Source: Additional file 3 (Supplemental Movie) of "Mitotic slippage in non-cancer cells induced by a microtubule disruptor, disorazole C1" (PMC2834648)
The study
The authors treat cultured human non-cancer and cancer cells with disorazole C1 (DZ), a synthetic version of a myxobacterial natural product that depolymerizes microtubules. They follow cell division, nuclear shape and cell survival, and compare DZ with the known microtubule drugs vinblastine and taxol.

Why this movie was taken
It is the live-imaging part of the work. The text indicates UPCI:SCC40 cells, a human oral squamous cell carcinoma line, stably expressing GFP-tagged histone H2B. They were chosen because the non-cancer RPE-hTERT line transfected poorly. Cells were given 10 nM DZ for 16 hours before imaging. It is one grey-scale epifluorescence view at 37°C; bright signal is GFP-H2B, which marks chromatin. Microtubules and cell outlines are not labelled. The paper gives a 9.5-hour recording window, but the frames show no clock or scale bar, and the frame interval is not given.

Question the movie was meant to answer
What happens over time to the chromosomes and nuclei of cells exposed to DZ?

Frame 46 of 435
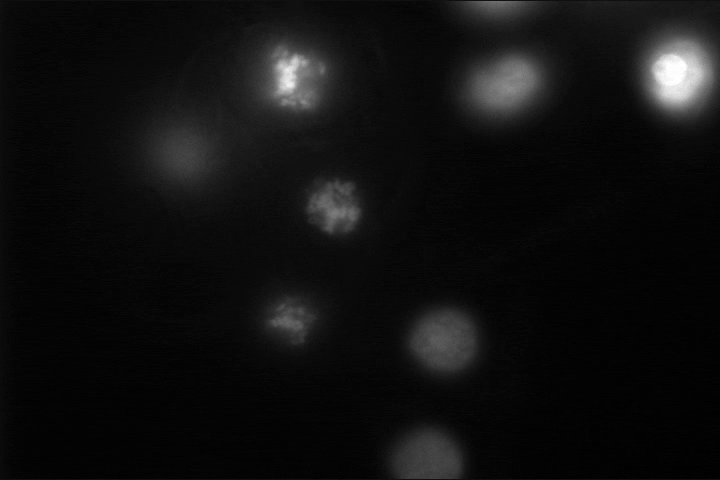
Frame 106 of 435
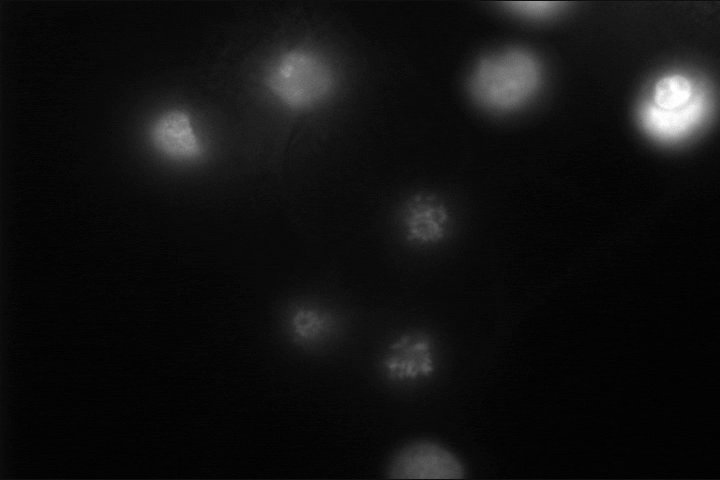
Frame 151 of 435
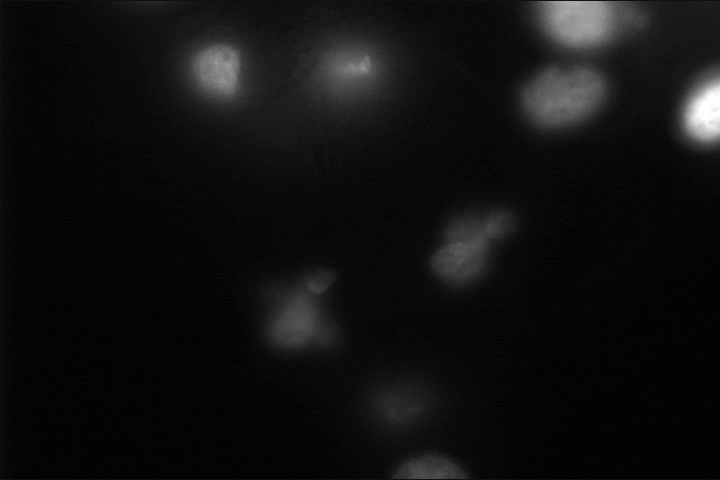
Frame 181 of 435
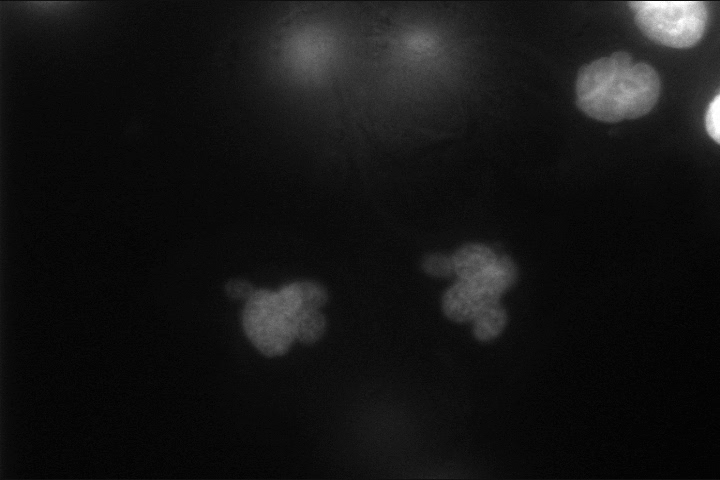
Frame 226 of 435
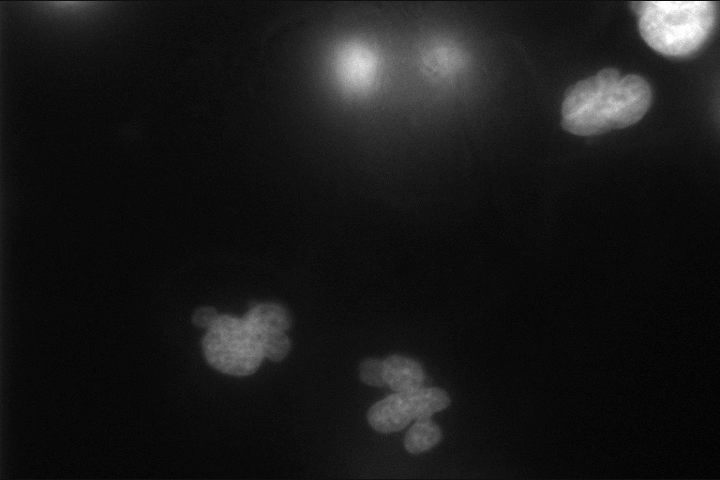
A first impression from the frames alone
An arrested cell throws its chromatin outward into three or four bodies, then gathers them again. Seen: an open chromosome ring (97-109) becomes, within one distinct image, a bright central body with a thin tail plus two dimmer smooth bodies (121-133), spanning clearly more than the ring did. At 145 the bodies blur unequally, so they lie at different depths. By 151-169 they are one contiguous lobed mass. Inference: slippage without any spindle should let chromatin decondense in place, so outward separation suggests residual poles drove an abortive multipolar anaphase, followed by failed cytokinesis and regrouping. The background describes the drug as depolymerizing microtubules, so force-driven separation at 10 nM would be notable. Scattered chromosome groups decondensing separately in a cell changing shape is the main alternative.

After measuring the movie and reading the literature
Arrested chromatin splits into clumps that later touch
One drug-arrested cancer cell left mitosis by splitting its chromosomes into three or four compact clumps within 15 minutes; the clumps then swelled until they touched, with little or no drawing-together needed, and the authors had already printed this cell as an example of mitotic slippage.

Disorazole-treated cells cannot build a working spindle, stay in mitosis for hours, and may leave it without dividing. Did one cell throw its chromatin apart at exit, as in a failed multipolar anaphase, and then gather it? The movie shows chromatin only, so the tests that would settle the cause (microtubules, poles, kinetochores, membrane, cyclin B) cannot be run.

The movie has 29 distinct images, 15 minutes apart by Fig 2c's timestamps.

The outward step is real in one of three cells seen exiting. The chromatin was one cluster, radius of gyration 16.5-18.5 pixels, for 105 minutes. In the next image it was a bright body, two smooth smaller bodies and a thin tail, with dark gaps and a radius near 21. Centres were 32-40 pixels apart, then 33-48. Its centroid shifted about 35 pixels while separate neighbours moved 4-7.

The gathering step is unresolved. Overall spread kept rising, but a control in which model bodies were pulled together showed that this measure hardly responds; outline solidity does. By solidity, frame 166 fits swelling with no inward movement from frame 121, or 0-25% from frame 136. Halving the distances is disfavoured. Against my reading, frame 151 fits about 25% inward movement and its blob spread fell, though it is defocused. Also, bodies moved slightly further apart from 121 to 136, beyond swelling in place. Depth is untested.

The lower neighbour made one side body with about 9% of its signal, and a third cell a crescent plus a lobe, so the 3-4-body form did not repeat.

The most economical explanation, by inference, is slippage: scattered chromosome groups reform nuclei separately while the cell changes shape, then swell into contact. Residual-pole force remains possible. Fig 1a shows microtubules surviving 10 nM, in interphase RPE cells after one hour, and low-nanomolar microtubule poisons elsewhere give multipolar division with partial cytokinesis failure. Cohesin is reported cleaved in paclitaxel slippage, so sister separation alone would not decide. Death is unlikely for this nucleus, which persists to 7:00, although SCC40 cells show PARP cleavage at 38 hours.

The authors arrow this cell in Fig 2c, including the separated stage, and count it as slippage (16 of 23 cells) without discussing abortive segregation. Separately enveloped clustered micronuclei after colcemid slippage are known. The image is published and the outcome ordinary; only the cause of the outward step, in one cell, stays open.

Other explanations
(1) Abortive multipolar anaphase on residual microtubules without cytokinesis: about 25%. FOR: Fig 1a shows many microtubules left in interphase RPE cells after 1 h at 10 nM; compact separated bodies; possible modest regrouping at 151; multipolar division with partial cytokinesis failure occurs with microtubule poisons at low nM doses. AGAINST: no plate or poles seen; sustained arrest. Unequal bodies do not discriminate. 
(2) Focus or projection alone: about 5%. Frame 121 is sharp with dark gaps, so separation is real; focus does affect 136-151. 
(3) Death fragmentation: about 5%. FOR: SCC40 shows PARP cleavage after 38 h DZ (Fig 6d). AGAINST: this nucleus decondenses and persists to 7:00 (Fig 2c). 
Strong regathering (half or more) is disfavoured in projection; movement in depth is untested.

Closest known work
Nearest: PMC2834648 (source, opened): the same cell printed as slippage; the dispersal step is not described in words. PMC6274067 (opened): colcemid-treated A9/CHO cells form clustered micronuclei enveloped separately at mitotic exit; same kind of outcome, smaller and more numerous bodies, no 15-min dispersal sequence in the passages read. PMC10602348 (passages opened): low-nM microtubule poisons give multipolar spindles and partial cytokinesis failure; differs because the lowest such doses do not cause sustained arrest. PMC2719800 (passages): multipolar anaphase is rare in undrugged CIN cells and about half fail cytokinesis. PMC6450912 (passages): H2B-GFP HeLa in nocodazole, slippage and micronuclei. PMC5017606 (passages): cohesin/Rad21 cleaved during paclitaxel slippage, so sister separation alone would not discriminate. PMC9520339, PMC6721694 (passages): slippage outcomes only. What remains new: only the unlabelled cause of the outward step, in 1 cell.

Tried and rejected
Splices: only the regular 15-frame holds. Field drift for 106-121: neighbours moved little. Integrated signal as DNA content: rejected, varies several-fold with focus and probable display scaling. Lobe tracking after 151 by watershed: failed. Rising Rg as proof against regathering: withdrawn after the pull-in control showed that Rg is nearly insensitive. Furrow or cell outline in stretched haze: not resolvable. Texture as an exit clock: focus-confounded.

